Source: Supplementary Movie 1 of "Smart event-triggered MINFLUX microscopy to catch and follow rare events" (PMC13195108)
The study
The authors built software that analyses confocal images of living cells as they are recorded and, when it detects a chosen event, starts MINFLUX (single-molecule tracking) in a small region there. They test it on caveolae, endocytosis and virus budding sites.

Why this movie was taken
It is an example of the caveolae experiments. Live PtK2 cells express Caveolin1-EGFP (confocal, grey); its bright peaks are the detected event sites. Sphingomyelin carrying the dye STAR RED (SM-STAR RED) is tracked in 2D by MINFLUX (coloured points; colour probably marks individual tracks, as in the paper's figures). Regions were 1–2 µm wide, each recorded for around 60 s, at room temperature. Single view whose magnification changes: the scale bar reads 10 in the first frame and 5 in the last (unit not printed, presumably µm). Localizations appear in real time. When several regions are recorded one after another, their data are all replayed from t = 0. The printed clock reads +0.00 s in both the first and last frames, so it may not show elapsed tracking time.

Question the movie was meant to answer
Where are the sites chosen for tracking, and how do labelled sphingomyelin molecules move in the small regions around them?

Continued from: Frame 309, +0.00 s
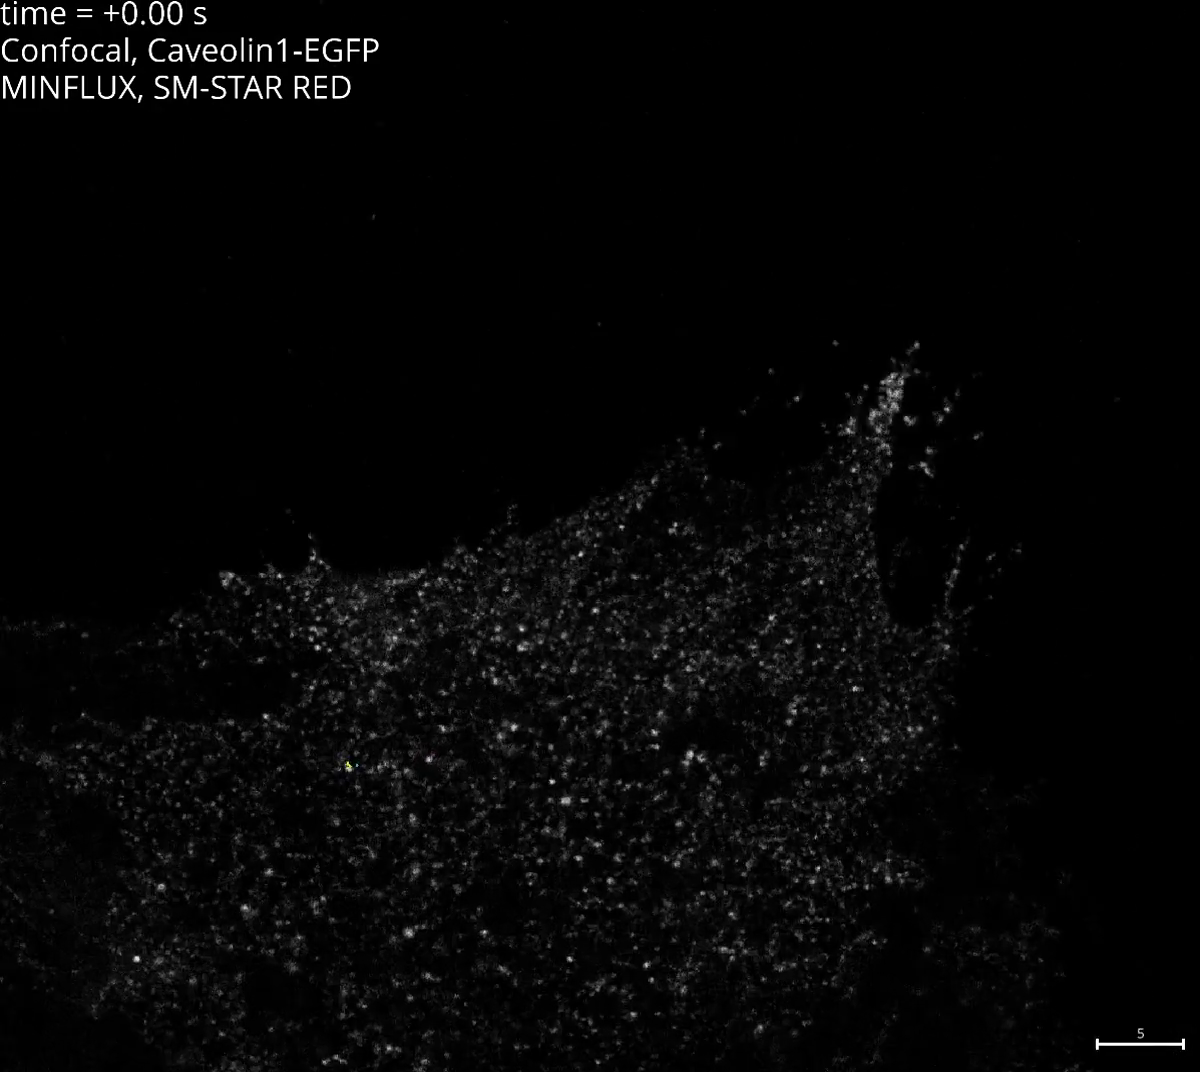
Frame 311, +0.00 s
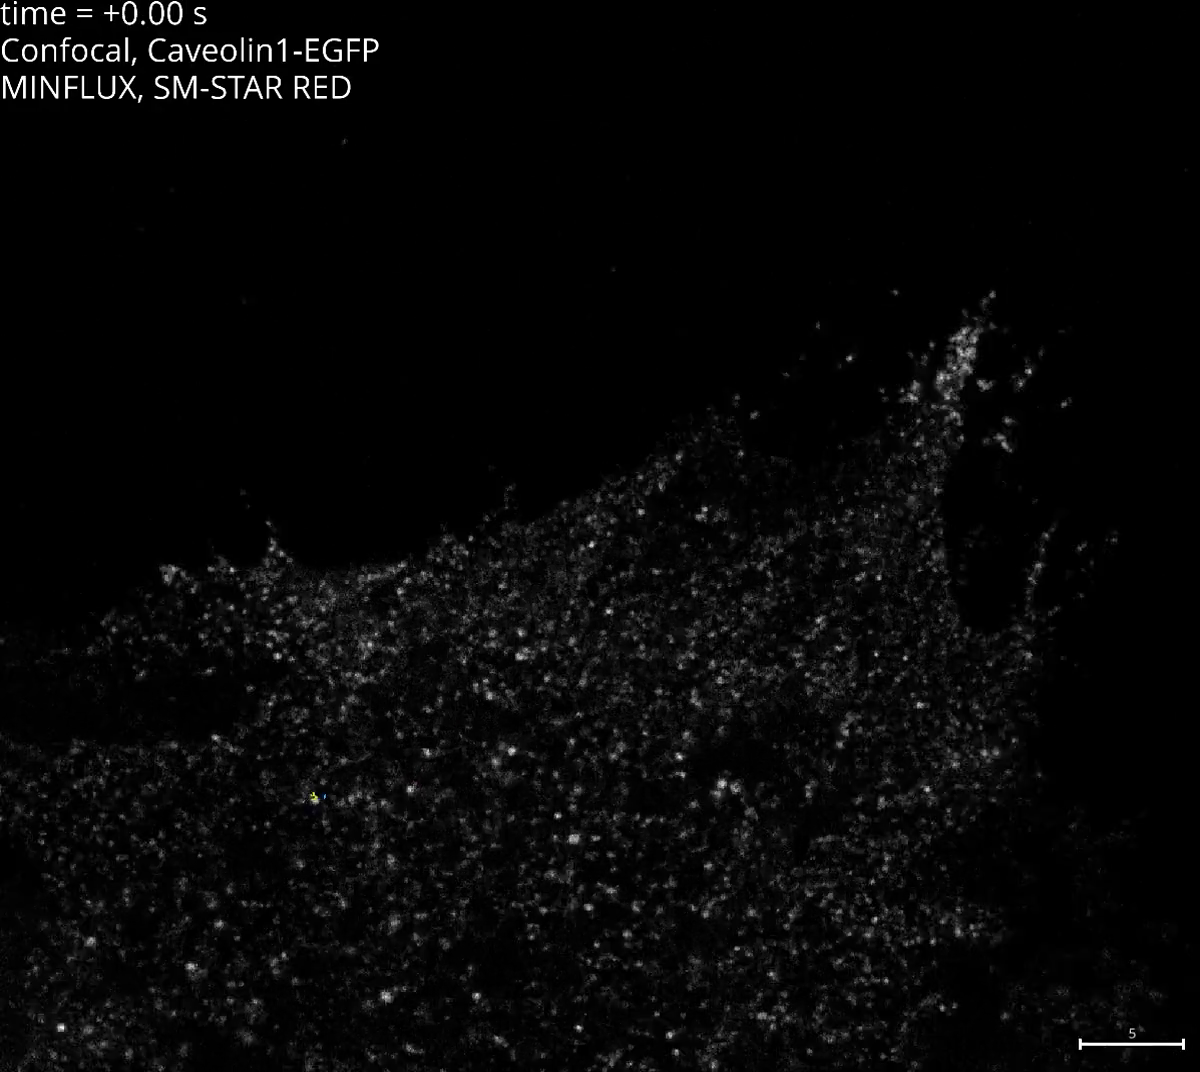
The cell shows no new biological change: the clock stays at 0 s while the view closes in on the fourth site, and the Caveolin1-EGFP puncta keep their arrangement. As before, this says nothing about lipid speed or caveola mobility.

The SM-STAR RED localizations now resolve into two clear groups about 0.5 µm apart, probably separate sphingomyelin tracks, with a fainter third on the far side of the punctum. One touches the caveolin punctum; the others lie beside it. Labelled lipid was therefore recorded both at the assembly and in adjoining membrane, but contact within the confocal blur cannot show that it entered a caveola.

The wider view also shows the free edge curving inward between pointed projections, a shape that in other adherent cells reflects actomyosin pulling between adhesions. Caveolae can flatten under high membrane tension, so their shape, and how they affect sphingomyelin, could vary across this cell. Caveolin puncta alone cannot reveal tension, and this site lies well away from the edge.

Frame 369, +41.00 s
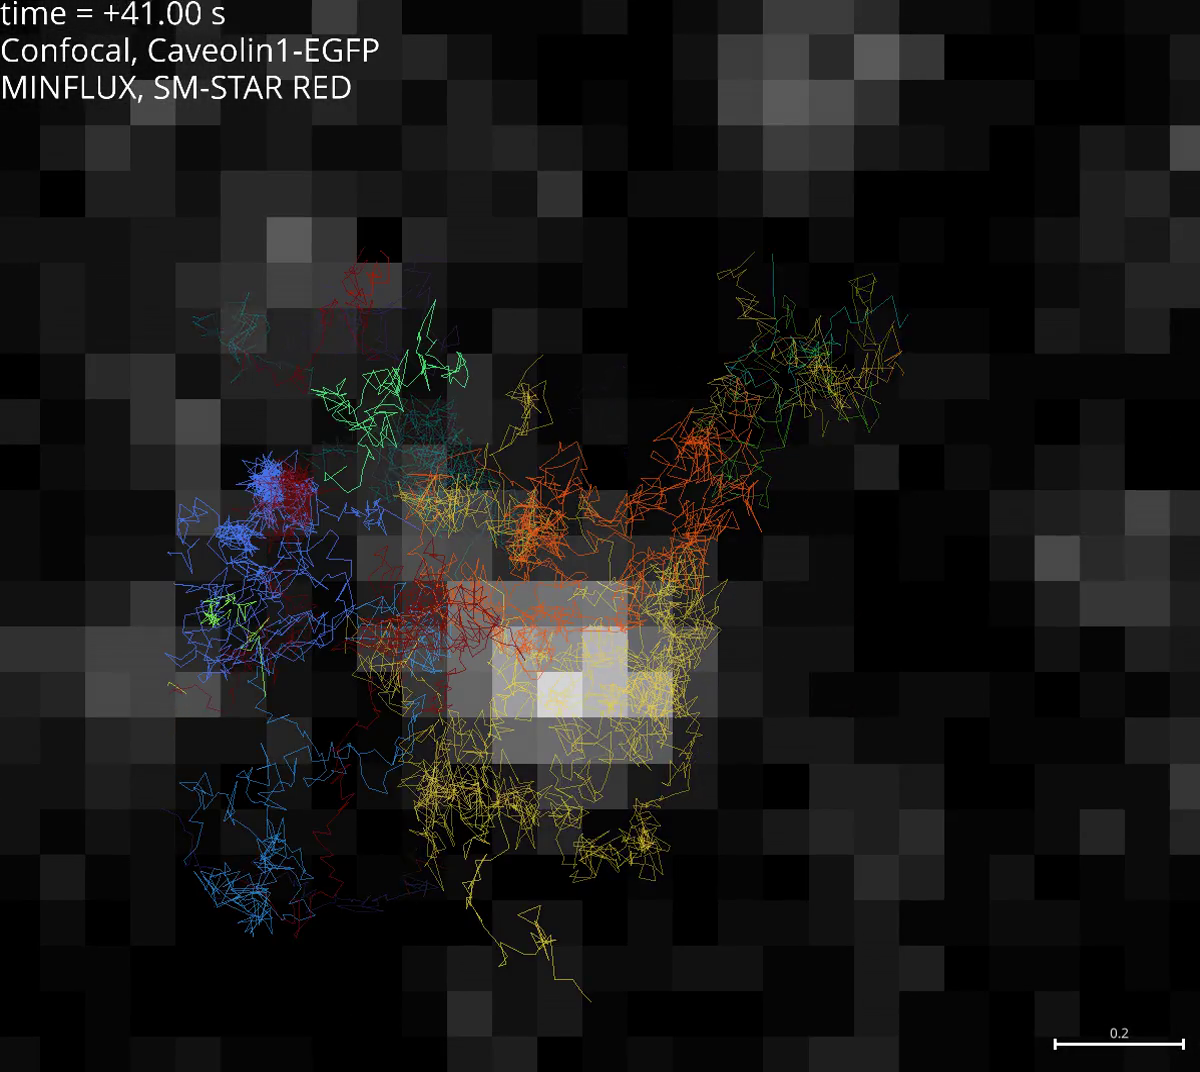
Labelled sphingomyelin moves over and around this fourth caveolin site, again without lasting capture over the punctum. At 0 s one track already reaches the punctum's upper rim; by 20 s another has wandered over the dim Caveolin1-EGFP patch beside it, in a tangle about 0.2 µm wide. By 25 s one path, probably a single molecule, covers the core and spreads below it, and by 41 s several longer paths cross the upper rim. The core's earlier emptiness was therefore probably sparse sampling, not exclusion.

The tightest slowing lies about 0.5 µm from the core, where caveolin signal is low: two tracks form adjoining knots, each about 0.1 µm wide, one by 25 s and the other only by about 41 s. If they are different molecules, a local feature probably holds them back, such as an actin-bounded corral, a clathrin pit or a caveola that moved there after the snapshot. One molecule tracked twice would weaken that reading.

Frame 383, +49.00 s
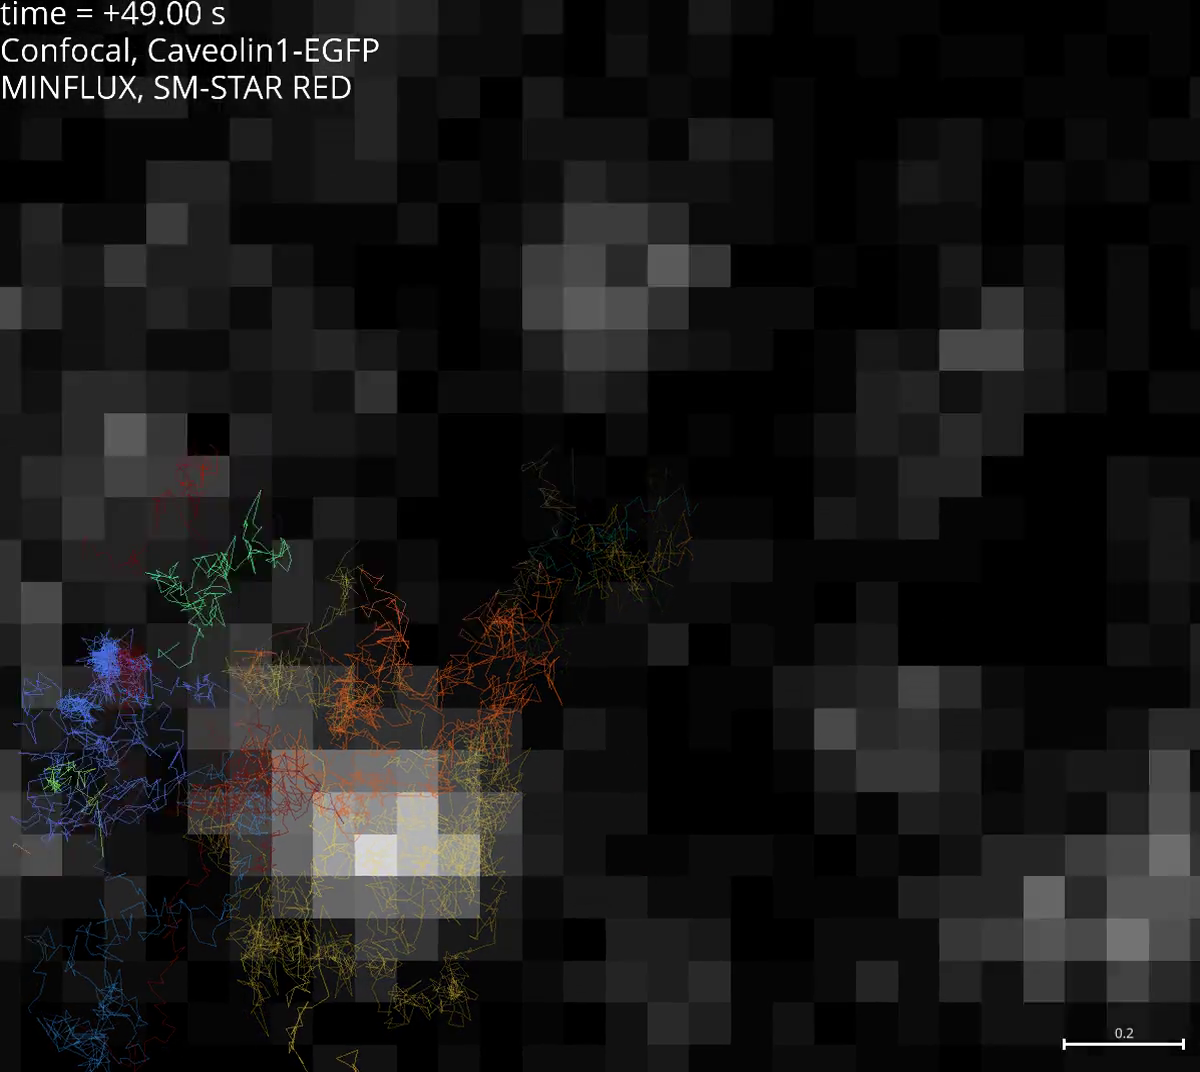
Almost no new sphingomyelin movement was recorded at this fourth site after about 41 s. The SM-STAR RED paths keep their shapes to 50 s and only dim, before the clock starts back and the view shifts. The unchanging knots are therefore records of earlier motion, and do not show lipid still held there. The pause could mean that no labelled molecule was caught, that dyes had bleached, or that recording had ended; it does not mean sphingomyelin left or stopped.

The tracks over the dim Caveolin1-EGFP patch came first, the path across the core later, and those along the upper rim and beside the knots among the last. Lipid probably visited the core and its surroundings at different times, with no sign of progressive gathering at the caveolin assembly.

Other caveolin assemblies lie only about 1–1.3 µm from this core but carry no tracks, probably because they fall outside the tracking region. Sphingomyelin could equally be passing there, unrecorded.

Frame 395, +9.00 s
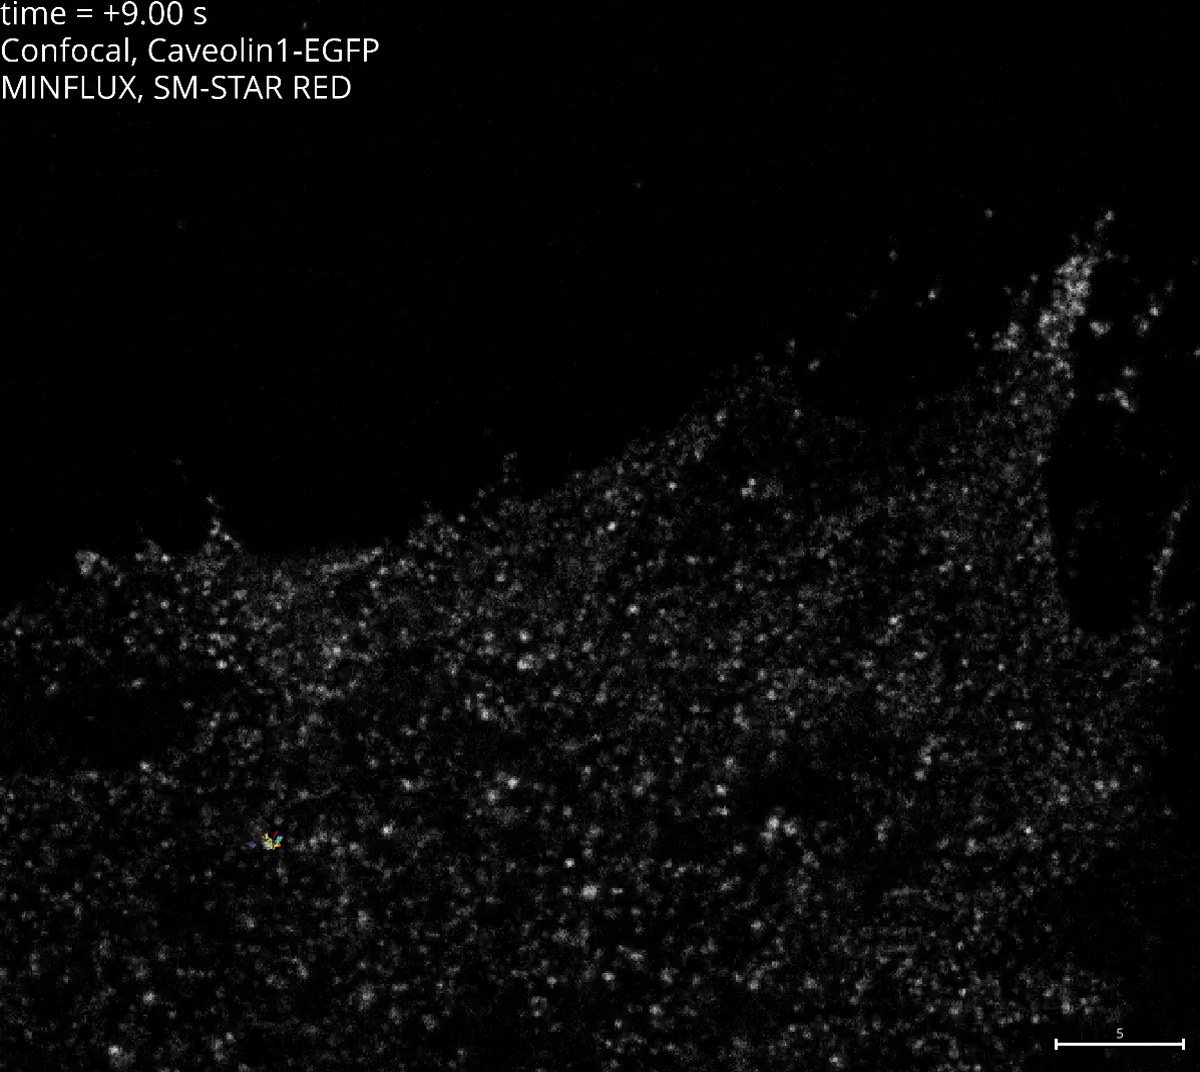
The cell undergoes no new event here: the clock rewinds from 49 to 9 s while the view widens. The SM-STAR RED tracks slip out of view partway and reappear, so sphingomyelin was neither lost nor taken up. They lie about 11 µm inside the free edge and about 5 µm from the caveolin-poor area, which fits the fourth site.

Read forward, the labelled lipid recorded in the first second already spanned about 1.1 µm in one direction, as wide as the patch ever became along it, while the other direction filled from about 0.6 µm at 0 s to about 1.1 µm by 50 s. Later tracks therefore partly revisited membrane already sampled, as expected for diffusion within a bounded tracking region. Pooled tracks still give no rate.

The caveolin-poor strip seems to taper into the cell, with Caveolin1-EGFP puncta continuing around its inner end. This weakens my suggestion of a cell boundary; it is more likely membrane out of focus or locally poor in caveolin. The site lies beyond it, in ordinarily dotted membrane.

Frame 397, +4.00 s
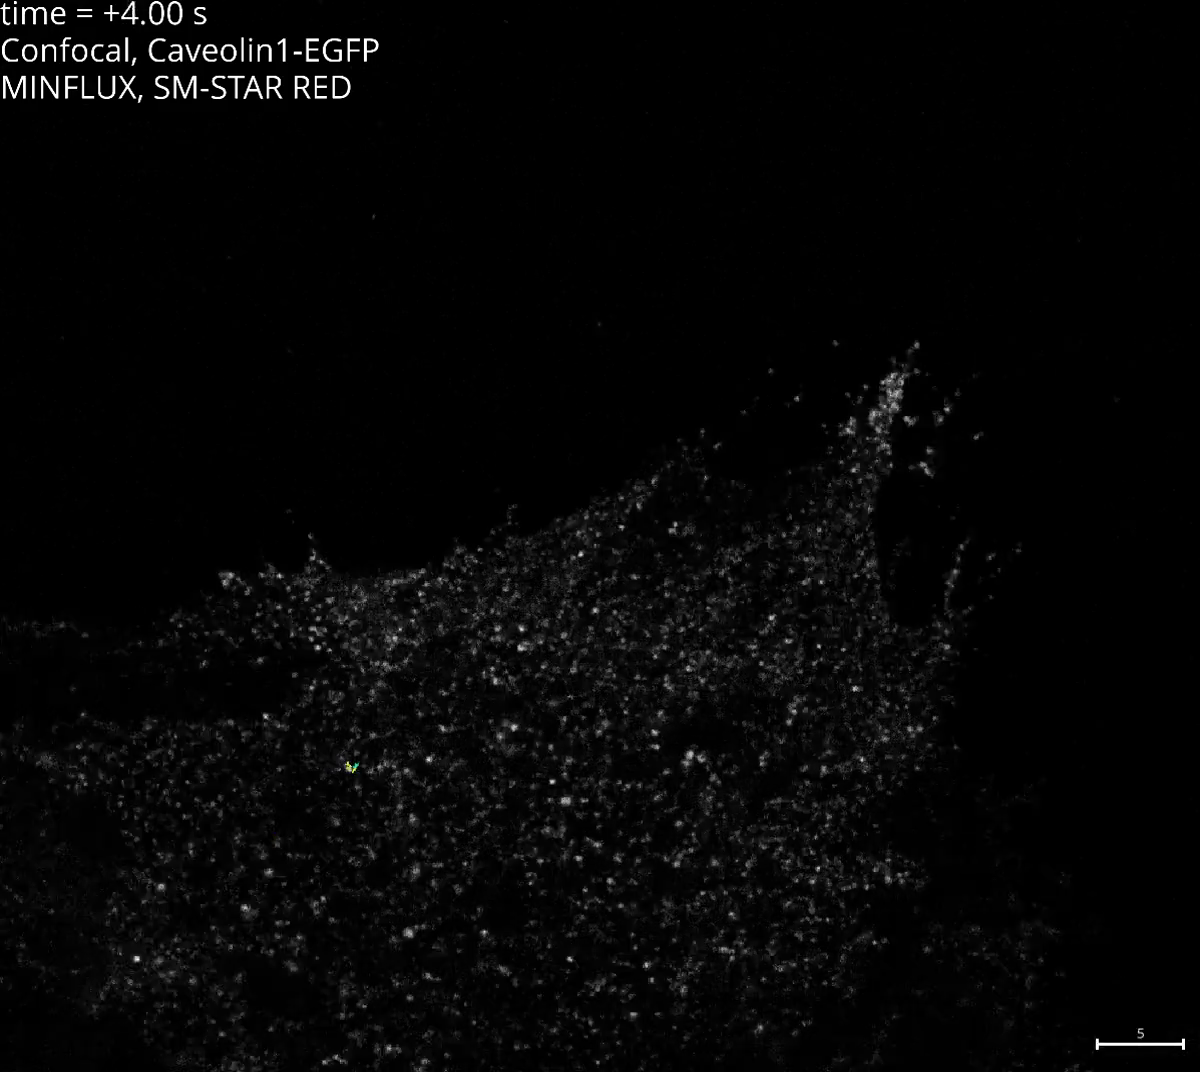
The cell undergoes no new biological event here: the clock rewinds from 9 to 4 s as the view widens, so the thinning SM-STAR RED tracks are not lipid loss. They stay at the fourth site, about 11 µm inside the free edge. At this magnification only the denser tracks can be seen, spanning roughly 0.7 µm at 4 s; the close view showed sparser ones reaching about 1.1 µm from the start, so the next few seconds mainly add tracks within membrane already reached.

The wider view shows the caveolin-poor strip running at least 15 µm outward from its tapered inner end, with Caveolin1-EGFP puncta along both sides. My rejection of a cell boundary was therefore too firm: a cleft between two cells or two lobes of one cell could produce this shape, as could membrane out of focus. The probed site lies beyond the tapered end, in ordinarily dotted membrane, so the strip probably does not affect the lipid movement recorded there.

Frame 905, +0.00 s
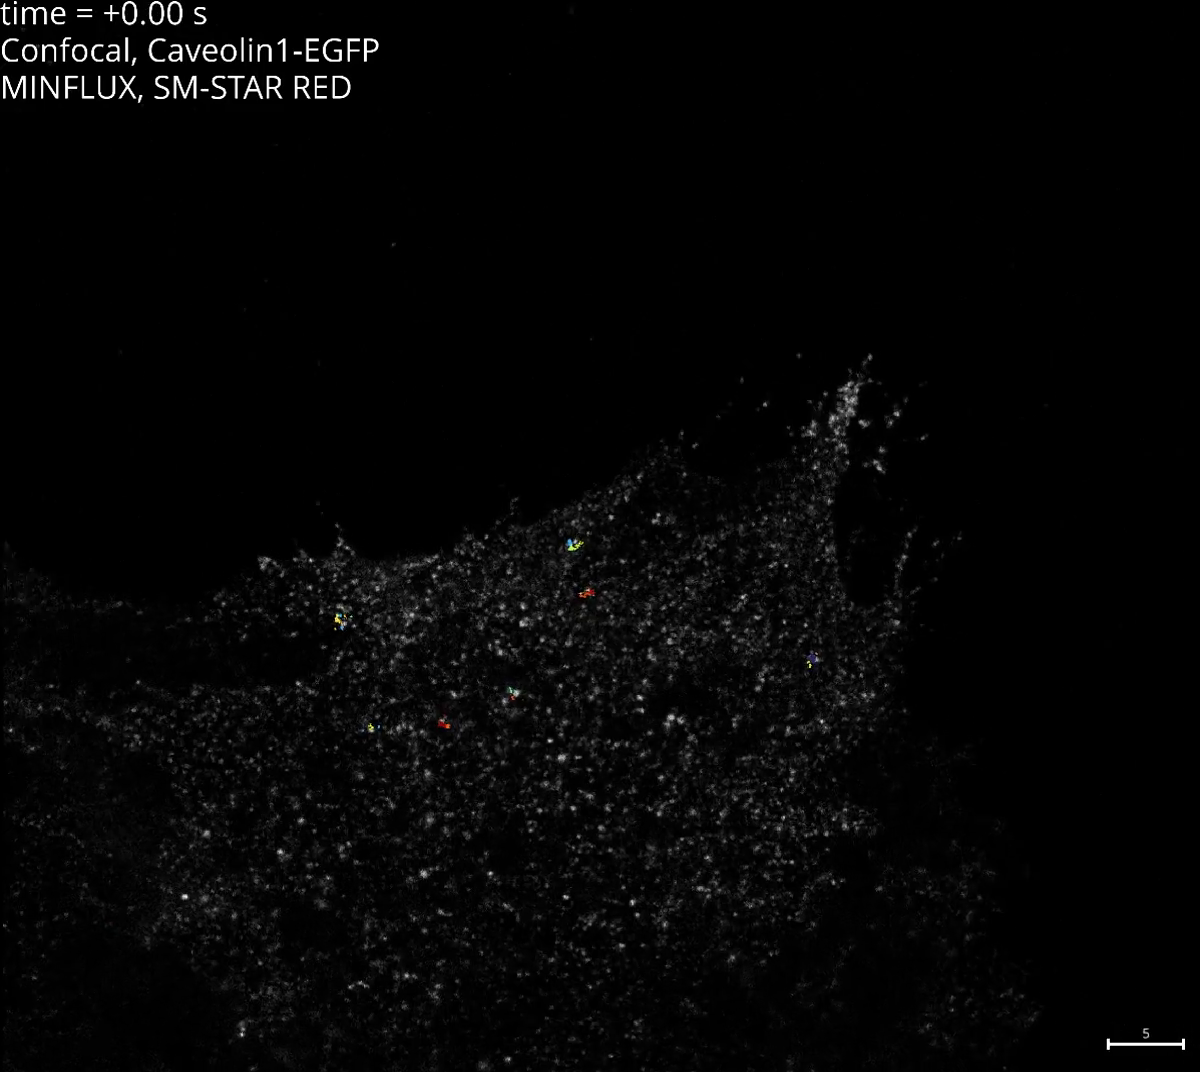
Labelled sphingomyelin keeps wandering around caveolin puncta at four further sites, but here some molecules are held still, mostly away from the bright caveolin. After a replay of the fourth site, the display moves to puncta about 3 µm inside the free edge (fifth), beside the caveolin-poor strip (sixth), on the flank nearest the pointed corner (seventh) and about 19 µm deep (eighth).

At the fifth and seventh, some tracks collapse into knots only 50–90 nm wide, 0.3–0.4 µm from the core where caveolin signal is low, while others cross the punctum. At the fifth, one knot is present from 0 s and another forms 55 nm away by about 25 s; at the seventh, several tracks pile onto one 70 nm spot within 4 s, and one short path leads away. Immobile dye, an actin corral, a clathrin pit or an unresolved caveola could explain this. At the sixth, tracks tangle at 0, 12 and 48 s within about 50 nm of each other, on the rim of a neighbouring punctum, which hints at a local feature by caveolin. The other sites show mostly meandering paths.

Finally all sites are replayed together from 0 s, seven of them already marked over about 31 µm of cell. The eighth is still empty because its first tracks come after 1 s. The nearest site to the dense corner band lies about 17 µm away.

